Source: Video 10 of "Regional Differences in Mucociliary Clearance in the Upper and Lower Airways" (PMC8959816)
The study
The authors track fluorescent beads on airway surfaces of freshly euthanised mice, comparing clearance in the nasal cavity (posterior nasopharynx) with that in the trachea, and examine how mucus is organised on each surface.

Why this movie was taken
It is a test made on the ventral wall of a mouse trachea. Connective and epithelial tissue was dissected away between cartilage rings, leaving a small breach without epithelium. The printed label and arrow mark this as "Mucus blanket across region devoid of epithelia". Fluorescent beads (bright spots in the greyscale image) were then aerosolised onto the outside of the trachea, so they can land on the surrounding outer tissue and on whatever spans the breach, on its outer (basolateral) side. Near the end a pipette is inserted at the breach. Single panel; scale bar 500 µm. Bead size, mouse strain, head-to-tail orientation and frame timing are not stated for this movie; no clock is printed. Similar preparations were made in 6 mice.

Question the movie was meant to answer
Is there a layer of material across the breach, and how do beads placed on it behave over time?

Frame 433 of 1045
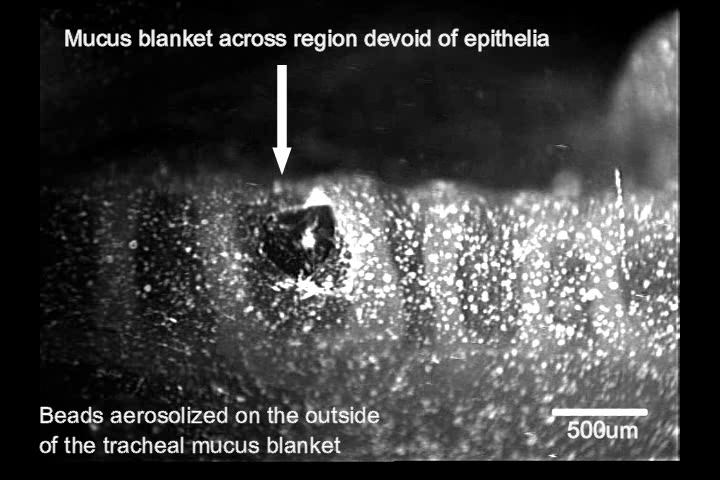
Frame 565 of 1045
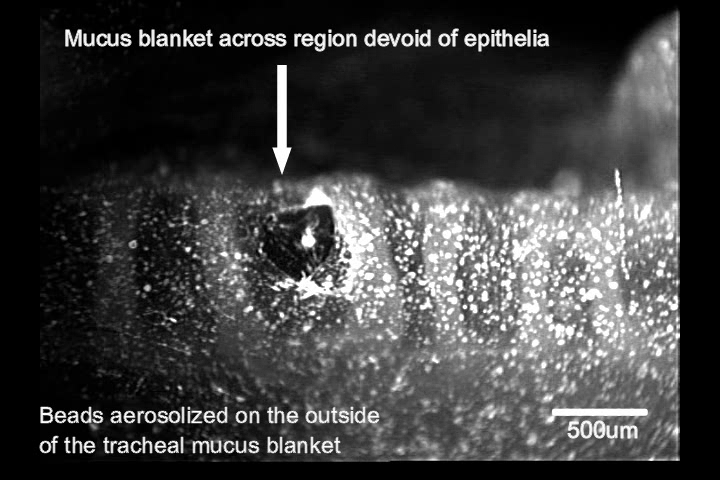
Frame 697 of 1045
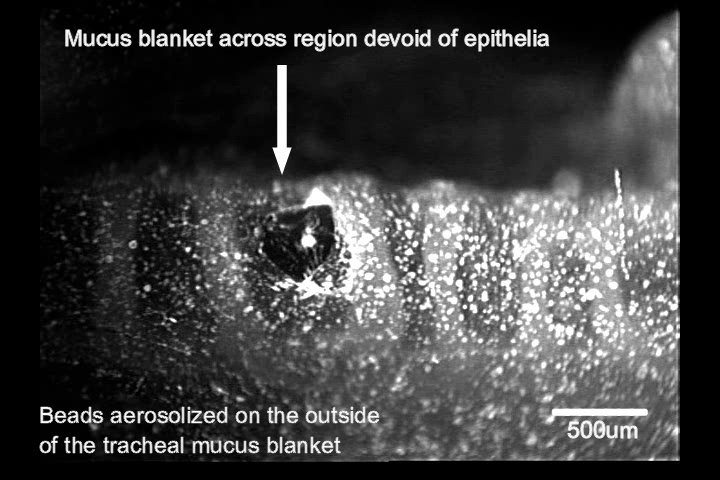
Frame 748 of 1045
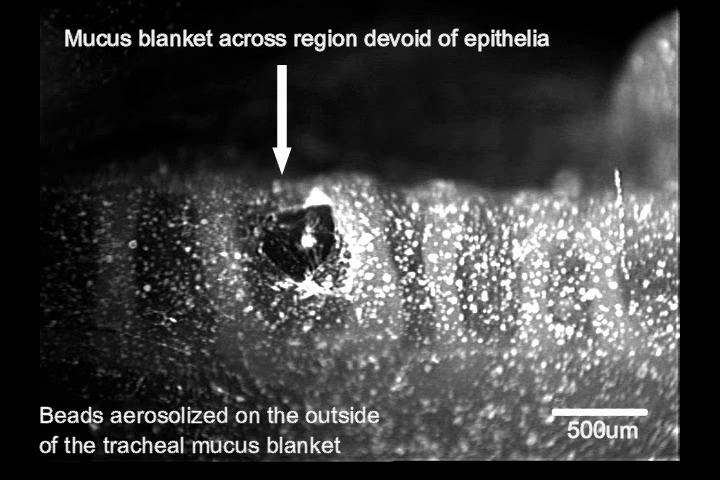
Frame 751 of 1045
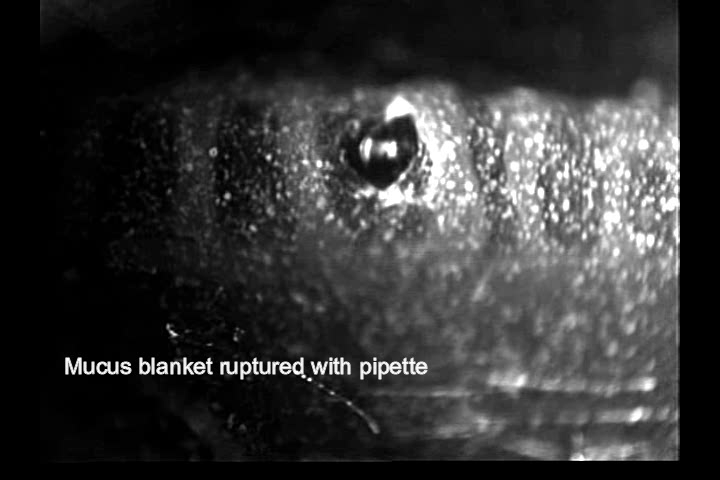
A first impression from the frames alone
The film is gathered toward one sink on the lower rim, fastest near the sink, without slowing down. Seen: specks near the lower rim creep about 45 µm toward one cluster, specks near the opposite rim only about 10 µm, and wall beads less than 2 µm. Established: a blanket conveyed by cilia should move as a sheet roughly along the airway, and passive drainage or elastic relaxation would normally slow down. Inference: a tethered film is being stretched or drawn in by a nearly constant driver. This could be evaporation, suction into a wet cut edge, or a few ciliated cells at that edge reeling in mucus. The last option would be a local and blocked form of clearance, and the movie does not exclude it.

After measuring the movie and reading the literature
Windpipe mucus film creeps steadily toward cut edge
In one film across a small hole in one mouse windpipe, described by the authors as showing no directed transport, the lower-left part stretches slowly and steadily toward the cut edge, but whether cilia, drying or liquid suction pulls it cannot be told from this recording.

The tests that would name the driver (humidity, blocked cilia, killed tissue, a luminal view) cannot be run here, so cause is untested. Everything below concerns one film in one mouse.

The paper asks whether mucus spanning a hole in the airway wall is carried across it. In the nasal passage it is. For the trachea the authors report no vectorial transport, noting that some beads "moved around slightly". In part of the film that slight motion is ordered.

After refocusing ends, the camera is steady to 0.3 px. Between frames 391 and 747, specks near the lower rim move 34-45 µm, far upper-left specks about 10 µm, and rim and wall beads about 2 µm or less. Of 33 film tracks, 31 outpace 95% of wall tracks. In the lower-left film, 13 of 14 tracks head within 45° of the lower bead cluster and speed rises toward it (Spearman -0.81). They do not slow: 8 of 10 whole-period tracks were slightly faster in the second half, and a fixed patch shows no trend.

The claim must be narrowed. Over the whole film, only 17 of 31 moving tracks head toward the cluster and 9 go away; on the right 7 of 14 go away, although some may be reflections. No single sink is resolved: parallel drift fits the directions at least as well as any point, and better than the cluster. The lower-left film stretches about 5% per 100 frames along the pull and narrows about 3% across it, so some gathering is possible; an earlier fit without narrowing included static rim beads and is withdrawn. Near the rim, speed before the refocus may have been higher.

I favour passive flow toward a wet edge, sustained by suction, added liquid or drying. One bright spot was still until frame 170 and moved after aerosol landed, and the reflection became irregular; both are weak. The steady speed counts against simple drainage or recoil and leaves cilia at the edge possible. Humidification counts against drying.

The paper partly contains this: the legend admits slight motion and Figure 5 has a tracheal bar of about 0.2 mm/min, close to 0.23 here if 30 frames/s is assumed. No other opened movie shows a tracheal breach. In the nasal breach, tracking finds motion over ten times faster per frame. The nearest independent paper describes anchored mucus strands stretched by cilia in pigs, recoiling in cystic fibrosis. What remains new is the map of a film over a cell-free gap.

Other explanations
Cilia at or beneath the lower cut edge reeling in a tethered film: about 20%. FOR: steady speed, 13 of 14 lower-left tracks heading to that edge, some sideways narrowing, gradient expected of a film held at the far rim. AGAINST: possible onset only after aerosol (one spot), opposed motion on the right (7 of 14). No cilia are imaged. Not excluded.
Elastic relaxation after droplets land: about 10%. FOR: coherent stretch. AGAINST: 8 of 10 tracks do not slow.
Capillary attraction of beads to the rim cluster without film motion: about 10%. FOR: speed rises and tracks narrow toward it. AGAINST: far specks move too, and directions fit parallel drift better than the cluster.
Drift, focus or compression artefact: under 5%. Wall patches measured the same way give zero.

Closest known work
PMC8959816 (opened, source): same movie; no vectorial transport, some beads moved slightly; no map of the motion.
PMC9060506 (opened by keyword passages), nearest independent paper: in pig airways mucus strands anchored at gland ducts are pulled and stretched by cilia; in cystic fibrosis they recoil abruptly, more often after saline aerosol. Same: anchored mucus stretched steadily. Different: strands on intact ciliated surface, known puller, recoil; here a film over a cell-free gap, unknown puller, no recoil seen in 391-747.
PMC6170422 (opened by keyword passages, a check, same group): stationary plaques and moving rafts in intact mouse trachea; no breach.
PMC5596833 and PMC5428518 (abstract openings only): mucus bundles thought to be anchored; evaporation carrying particles to a drop edge.
Left as new: a speed and strain map of a film over a tracheal gap, in one preparation. None came up in 8 searches, which is weak evidence of absence.

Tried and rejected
Camera drift: rejected.
Convergence on a point: not preferred over parallel drift; but transverse strain with film tracks only is negative, so sideways gathering is neither excluded nor proved.
My first statement that there is no sideways gathering and positive divergence: withdrawn, because that fit included static rim beads.
Frames 255-389: camera shift and refocus; patch correlation at 185-285 is too coarse to compare early speed.
Clean-looking film after the 751 cut as proof of sweeping: differently lit and blurred; with blur matched one region has less texture than expected (5.2 against about 8.5), the other does not (11.3 against about 10.6), so left open.
Video 9 beads fanning toward a notch outside the breach as a second example of edge suction: tracks mix with label letters and linking jumps; not used.
Frame rate from Videos 3 and 9: at 30 frames/s Video 3 gives about 2.6 mm/min (paper 3.28) but Video 9 only about 3 (paper 10.7), so it remains unknown.
The wall control of the single-spot tracker failed because its starting points jumped; other wall controls stand.

